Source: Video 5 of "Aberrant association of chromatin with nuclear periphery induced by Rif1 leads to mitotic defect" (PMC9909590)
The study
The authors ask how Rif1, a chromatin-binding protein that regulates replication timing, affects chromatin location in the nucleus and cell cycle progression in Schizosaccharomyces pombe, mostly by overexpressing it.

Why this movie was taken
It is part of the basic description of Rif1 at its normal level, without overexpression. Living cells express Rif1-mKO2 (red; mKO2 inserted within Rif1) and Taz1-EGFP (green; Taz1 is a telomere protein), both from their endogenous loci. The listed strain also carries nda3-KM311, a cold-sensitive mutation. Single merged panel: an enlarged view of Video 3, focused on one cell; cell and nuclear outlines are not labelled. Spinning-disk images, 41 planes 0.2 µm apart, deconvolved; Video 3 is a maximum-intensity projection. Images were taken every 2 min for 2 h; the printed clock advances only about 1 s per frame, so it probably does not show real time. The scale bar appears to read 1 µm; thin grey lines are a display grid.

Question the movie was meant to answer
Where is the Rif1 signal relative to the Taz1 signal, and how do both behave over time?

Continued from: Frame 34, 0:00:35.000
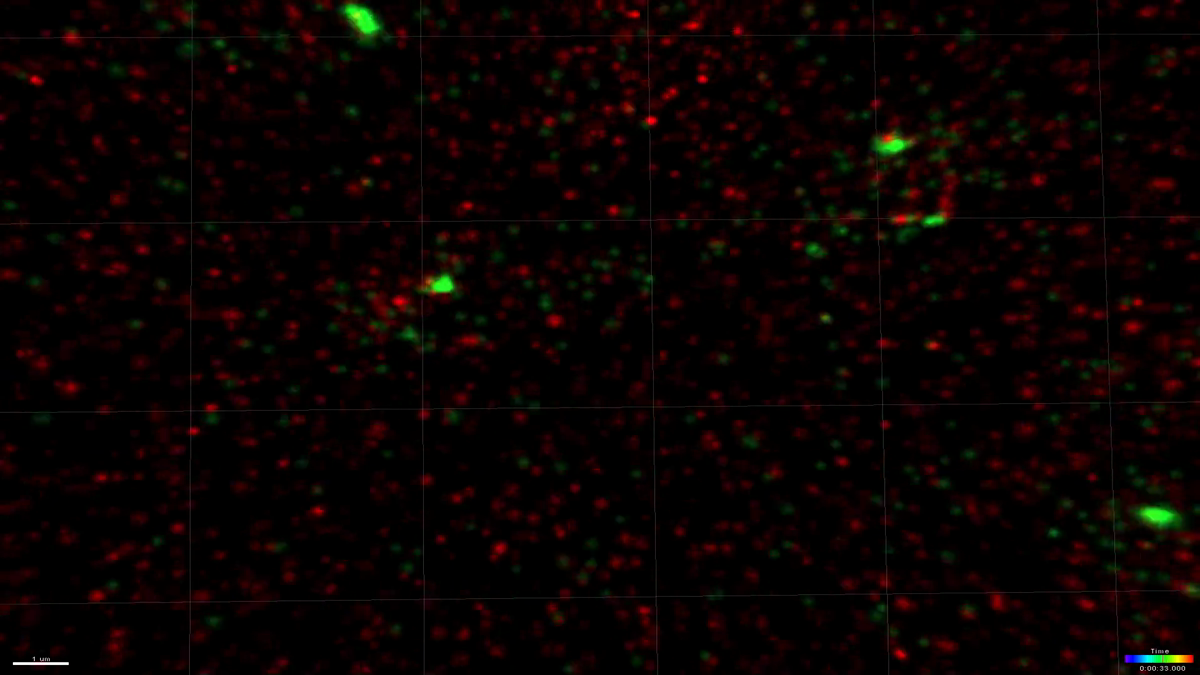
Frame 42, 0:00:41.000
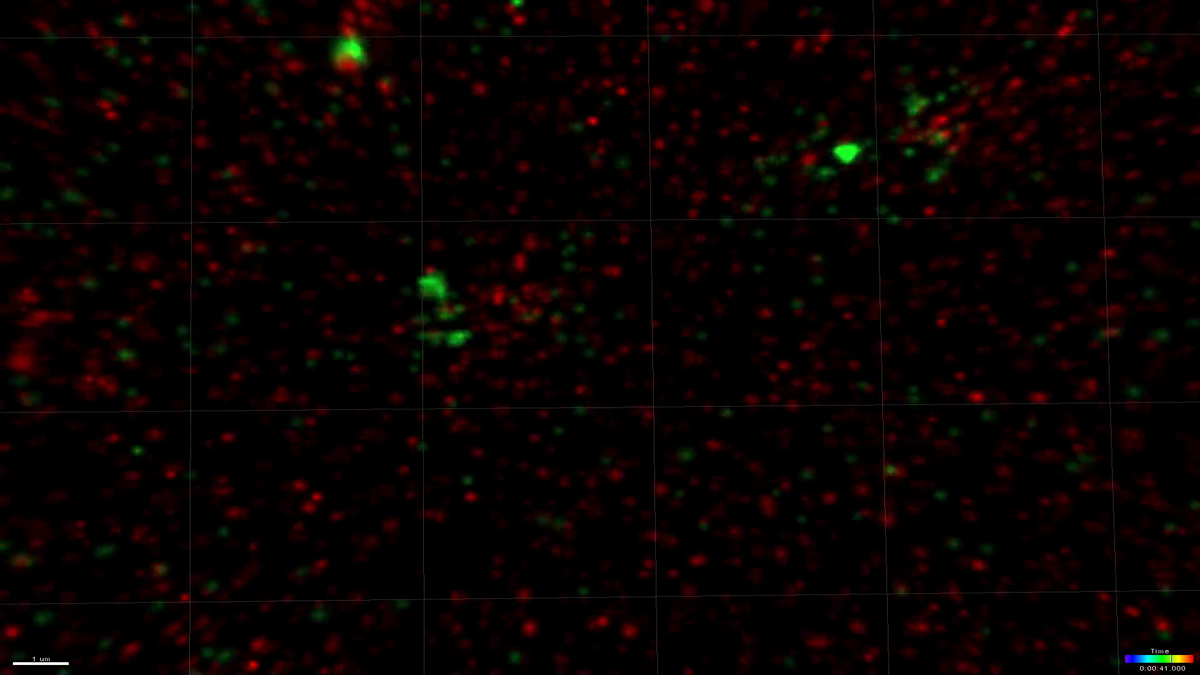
Both daughter nuclei now hold several separate telomere groups, so clustering after mitosis remains partial and dynamic. The nucleus that had one dominant Taz1 focus resolves into two, then about three foci, ending as two weaker groups roughly 1.3 µm apart. My comparison with the mother's pre-mitotic layout therefore described a passing state. Its sister keeps one compact Taz1 focus, while the rest of its telomeres become two or three weaker foci, finally about 1.6 µm away. These distances still fit within one nucleus, and envelope-bound groups may be shifting or the nucleus rotating. Replication could also alter grouping, but no S-phase marker tests this.

Rif1 strongly overlaps the first daughter's main Taz1 focus midway, then lies mostly beside the telomeres. In the sister, Rif1 patches end up between and beyond the weaker Taz1 foci, with little on the strongest one. Rif1 may be occupying arm chromatin there. But Rif1 at telomeres is now at about half its starting level across the wider field while Taz1 holds steady, as bleaching would produce, so these losses of overlap are not evidence of exchange. The nuclei are about 8.5-9.4 µm apart, with no sign of another mitosis.

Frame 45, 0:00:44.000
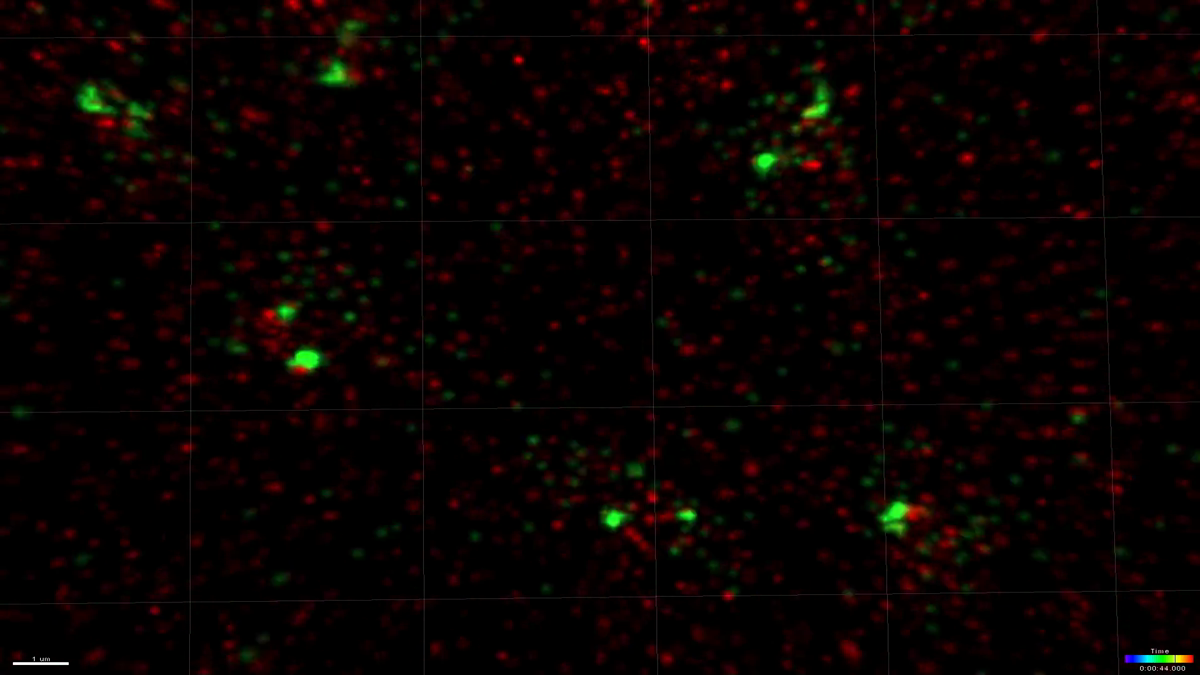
Cells around the daughters have been displaced bodily, so the two daughter nuclei can no longer be followed with confidence. Within one frame their telomere clusters leave their places and about six nuclei fill the view. Two of these, about 10 µm apart, could be the daughters shifted and turned, but their Taz1 patterns do not prove it. The stage has not simply jumped: the neighbour stays within about 0.7 µm of its place, and in the wider field many nuclei barely move while others shift by 1-4 µm. Poorly attached cells are probably sliding, which could also explain the neighbour's earlier moves. None of this is evidence of another mitosis.

The new nuclei still widen the sample. Most have one to three Taz1 groups within about 1-1.5 µm, consistent with interphase clustering. Rif1 overlaps one nucleus's dominant Taz1 focus, then lies at its edge and beside a second, weaker focus. In another, probably the same nucleus throughout, several Taz1 foci gather into one compact group flanked by Rif1. Close but incomplete Taz1-Rif1 association is therefore not peculiar to the original daughters.

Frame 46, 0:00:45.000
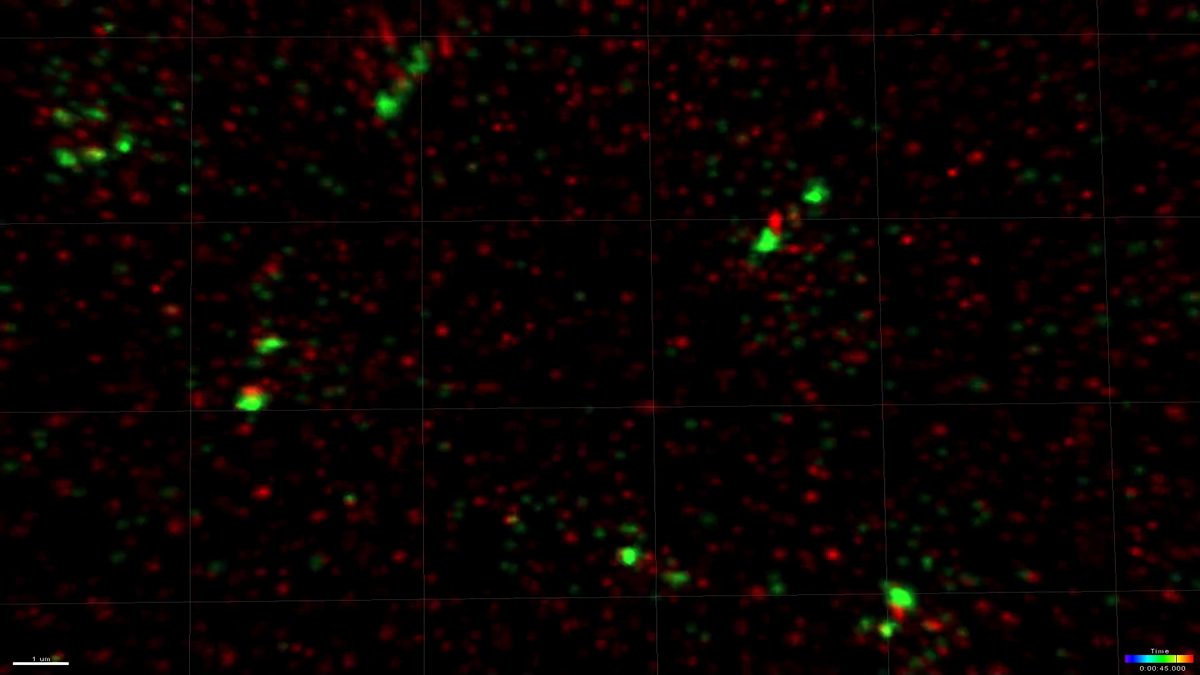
Nuclei in this field keep their telomeres in a few groups while the cells themselves are still shifting. All six move the same general way by about 0.7-1.9 µm but drift sideways differently, so shared drift is combined with movement of individual cells or nuclei. In one nucleus, the line joining two Taz1 foci turns by roughly 35° while their spacing goes from about 1.2 to 1.5 µm, which rotation of the nucleus could produce without rearrangement.

Local packing does change elsewhere: one compact cluster now resolves into two foci about 0.7 µm apart, and another nucleus's telomeres spread into several weaker foci. With a single frame of change, either could also be a new viewing angle.

In three nuclei, Rif1 touches or partly overlaps the main Taz1 focus on the side facing the second focus. These offsets point in different directions, so a uniform channel shift cannot explain them all. Rif1 may extend onto neighbouring subtelomeric chromatin, though that is unmarked. Nothing indicates mitosis.

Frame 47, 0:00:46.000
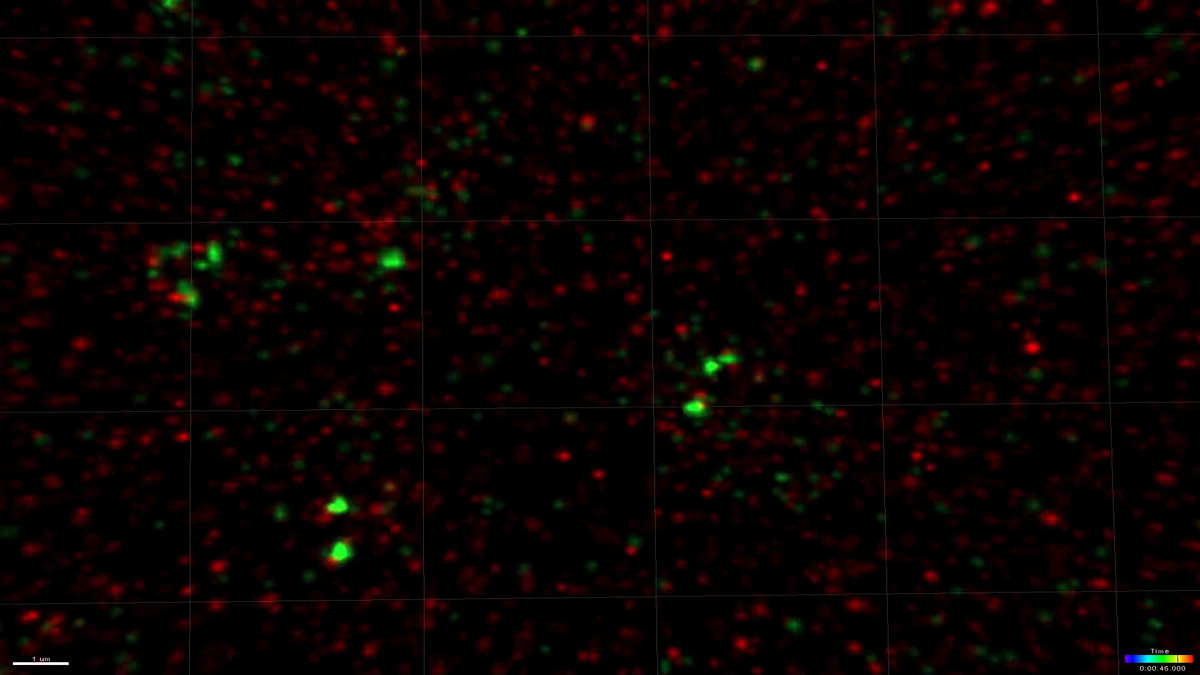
Four nuclei probably remain traceable, and their telomeres stay in small groups while the cells themselves are displaced. These nuclei move about 3.5-3.8 µm the same general way, and the two nuclei ahead of them would have been carried out of view. The flanking nuclei also draw closer together, so the cells are probably shifting against one another as well as drifting. Matches after such a large jump are provisional.

In two nuclei, the paired Taz1 groups close from about 1.3-1.5 µm to about 1 µm and change angle, as whole-nucleus rotation could produce; one group now resolves into two foci. Another nucleus goes from two foci to one main focus. The most dispersed nucleus still has several Taz1 foci, now in a loose ring about 1 µm across with Rif1 beside some of them. Its telomeres may lie around the nuclear edge or be declustering before mitosis, but nothing has separated.

Rif1 now lies on the outer edge of one main Taz1 focus, so the inward-facing arrangement I noted was not lasting.

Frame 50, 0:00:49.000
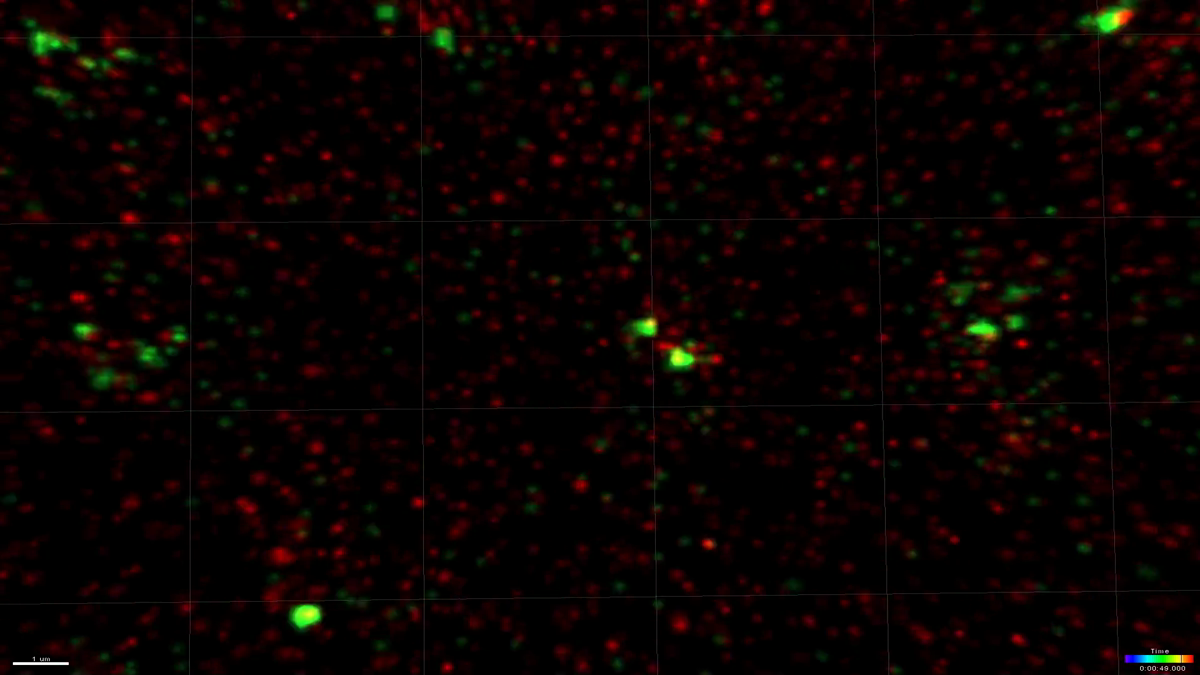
Telomeres keep changing how they group inside nuclei that are still being displaced, and none visibly divides. The most dispersed nucleus keeps several weak Taz1 foci across about 1.5-1.7 µm without forming two sets. That gives no support so far to my idea that it was about to enter mitosis, though roughly 6 min of observation is too short to exclude it.

In one nucleus, two Taz1 groups about 1.2 µm apart close to 0.6 µm, then appear as a single compact focus with Rif1 overlap. They may have clustered, or the nucleus may have rotated until they lined up in projection. Another nucleus does the reverse, ending with one main focus and weaker ones around it. A third keeps two Taz1 groups, about 1.2 µm apart at first and then 0.85-0.9 µm; Rif1 finally overlaps both and lies beside them.

At first two nuclei shift by about 3.5-4.5 µm while the other two barely move, if my matches hold, so the cells are moving against one another rather than simply drifting together.

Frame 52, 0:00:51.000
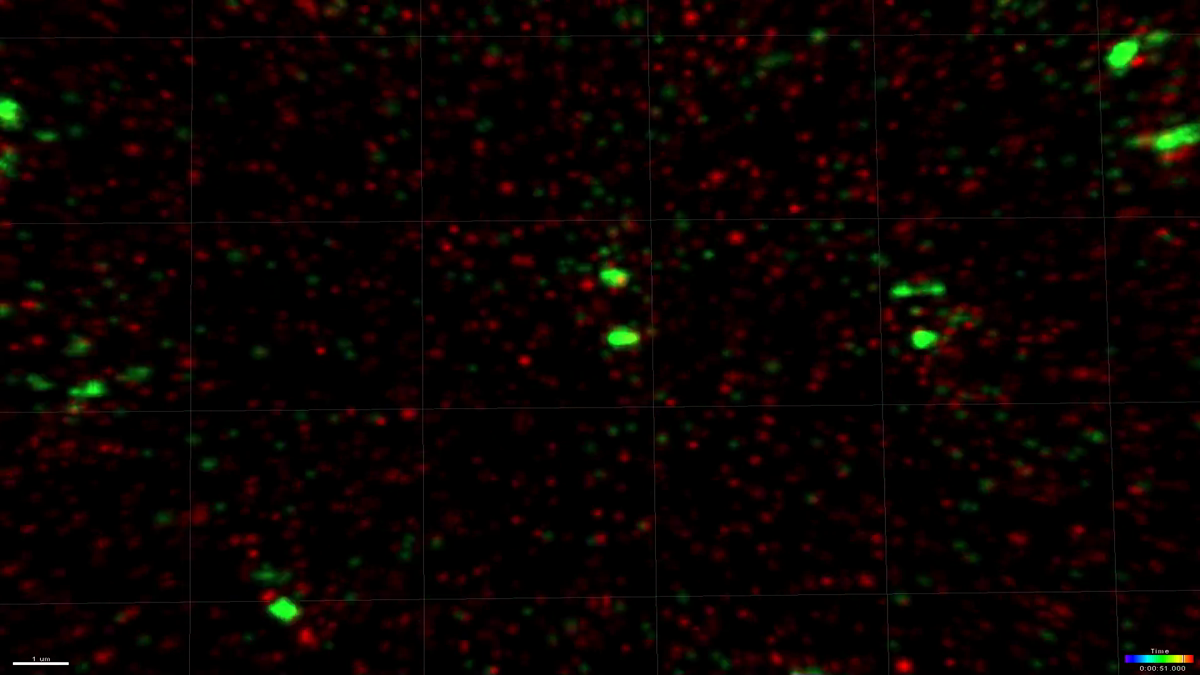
Telomeres stay in a few groups per nucleus, but the groups turn and rearrange, and no nucleus divides. The nucleus with two Taz1 groups first widens their spacing from about 0.85 to 1.35 µm; the line joining them then swings by roughly 40° at nearly constant spacing, suggesting nuclear or whole-cell rotation. Both groups keep only partial Rif1 overlap. In the nucleus with one main focus and several weaker ones, two weak foci line up as a linked streak about 0.9 µm long. These telomeres may be clustering along the envelope, but this enlarged view stretches everything by about a quarter in the streak's direction, and other foci look elongated the same way.

The dispersed nucleus still spreads weak Taz1 foci over about 1.5-1.7 µm without making two sets, so my premitotic suggestion remains unsupported. Around one compact Taz1 cluster, Rif1 goes from overlapping to flanking both sides, perhaps on adjacent chromatin, though speckle limits this reading. Three nuclei shift together by about 0.7-1 µm while another barely moves, so cells still slip relative to one another.

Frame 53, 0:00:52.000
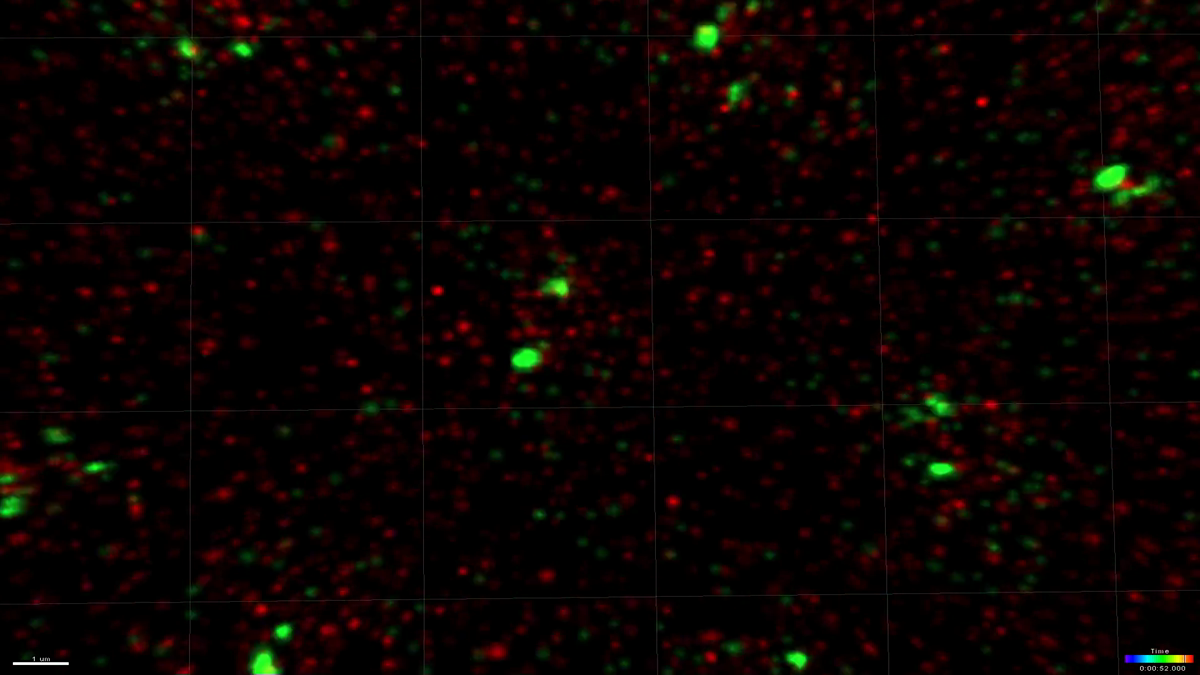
Telomere groups keep loosening and turning within nuclei that are again displaced, and none shows division. In the nucleus with the linked Taz1 streak, the streak breaks into a small patch of weak foci with some Rif1 touching, about 1.4 µm from the unchanged main focus. The line was therefore a passing arrangement, giving little support to my idea of clustering along the envelope.

In the two-group nucleus, spacing grows from about 1.4 to 1.7 µm, the axis turns by roughly 30°, and one Taz1 group weakens. Rotation in projection could explain much of this, but decompaction or movement out of focus could dim that group. Near another nucleus's compact Taz1 focus, Rif1 sits between it and a branched, weaker Taz1 streak, plausibly on subtelomeric chromatin linking the groups.

The dispersed nucleus still forms no two sets. If my matches hold, nuclei move about 1-2.7 µm in different directions, and two more enter view with similarly paired Taz1 groups, so cells are still slipping past one another.

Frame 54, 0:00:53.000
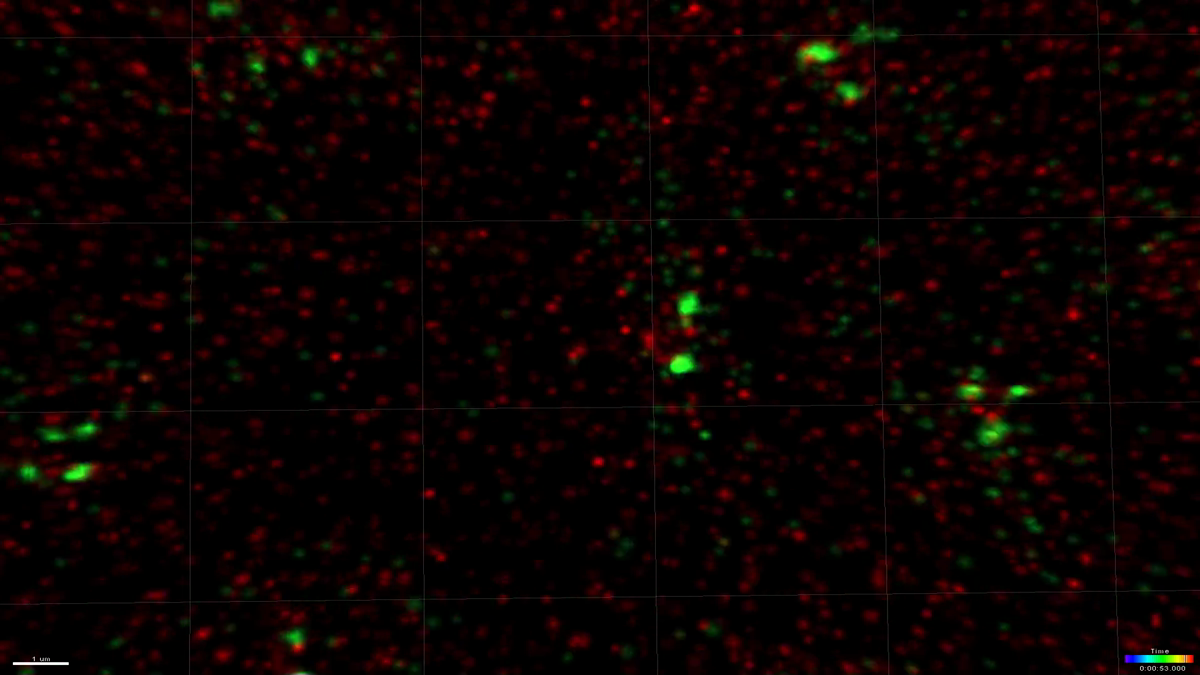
The telomere groups in the two-group nucleus did not keep separating. Their spacing shrinks from about 1.7 to 1.3 µm, the axis turns back by roughly 15°, and the Taz1 group that had weakened is bright again. Its dimming in my last note was therefore temporary, which fits nuclear rotation or movement out of focus better than lasting decompaction. Patchy Rif1 now lies between the two groups, one spot touching the recovered group, perhaps on subtelomeric or arm chromatin.

In another nucleus, two Taz1 groups also close from about 1.25 to 0.95 µm; Rif1 overlaps the main focus and edges the second. A third nucleus now resolves three Taz1 foci around a little Rif1, and one entering further into view shows four within about 1 µm, so clustering remains incomplete.

If my matches hold, nuclei shift the same general way by about 0.3 to 2.8 µm, so cells are still slipping past one another. No telomeres separate into two sets as they did in mitosis.

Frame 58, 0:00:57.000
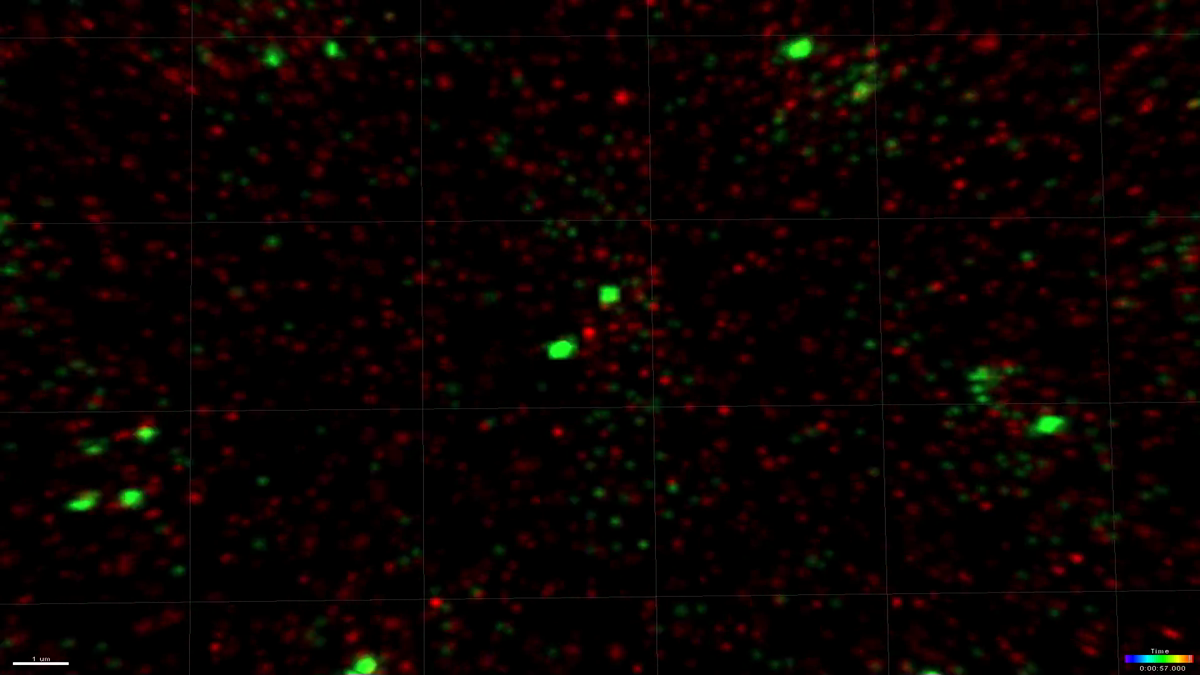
Telomeres remain in a few changing groups per nucleus, and over roughly 8 min (if frames are 2 min apart) none separates into two sets. In the two-group nucleus, spacing falls from about 1.3 to 0.8 µm, then widens to 1.6 µm, without the groups merging. The line joining them swings by about 70° as the spacing widens. Whole-nucleus rotation can explain both changes, because turning in depth shortens the projected spacing; real relative movement may contribute.

In the nucleus that had three Taz1 foci, one becomes dominant and the others form a weak patch about 1.4 µm away. Rif1 strongly overlaps the dominant focus midway, then is barely detectable on it. Another nucleus ends with one compact Taz1 focus carrying little Rif1 and a looser group mixed with Rif1. Taz1 compaction and Rif1 overlap may vary separately, but Rif1 at many telomeres has faded close to background speckle, probably through bleaching, so such differences may be chance and cannot be called release. A third nucleus ends with four foci, so clustering stays incomplete. The central nucleus moves about 3 µm one way, then partly back, so cells are not simply drifting.

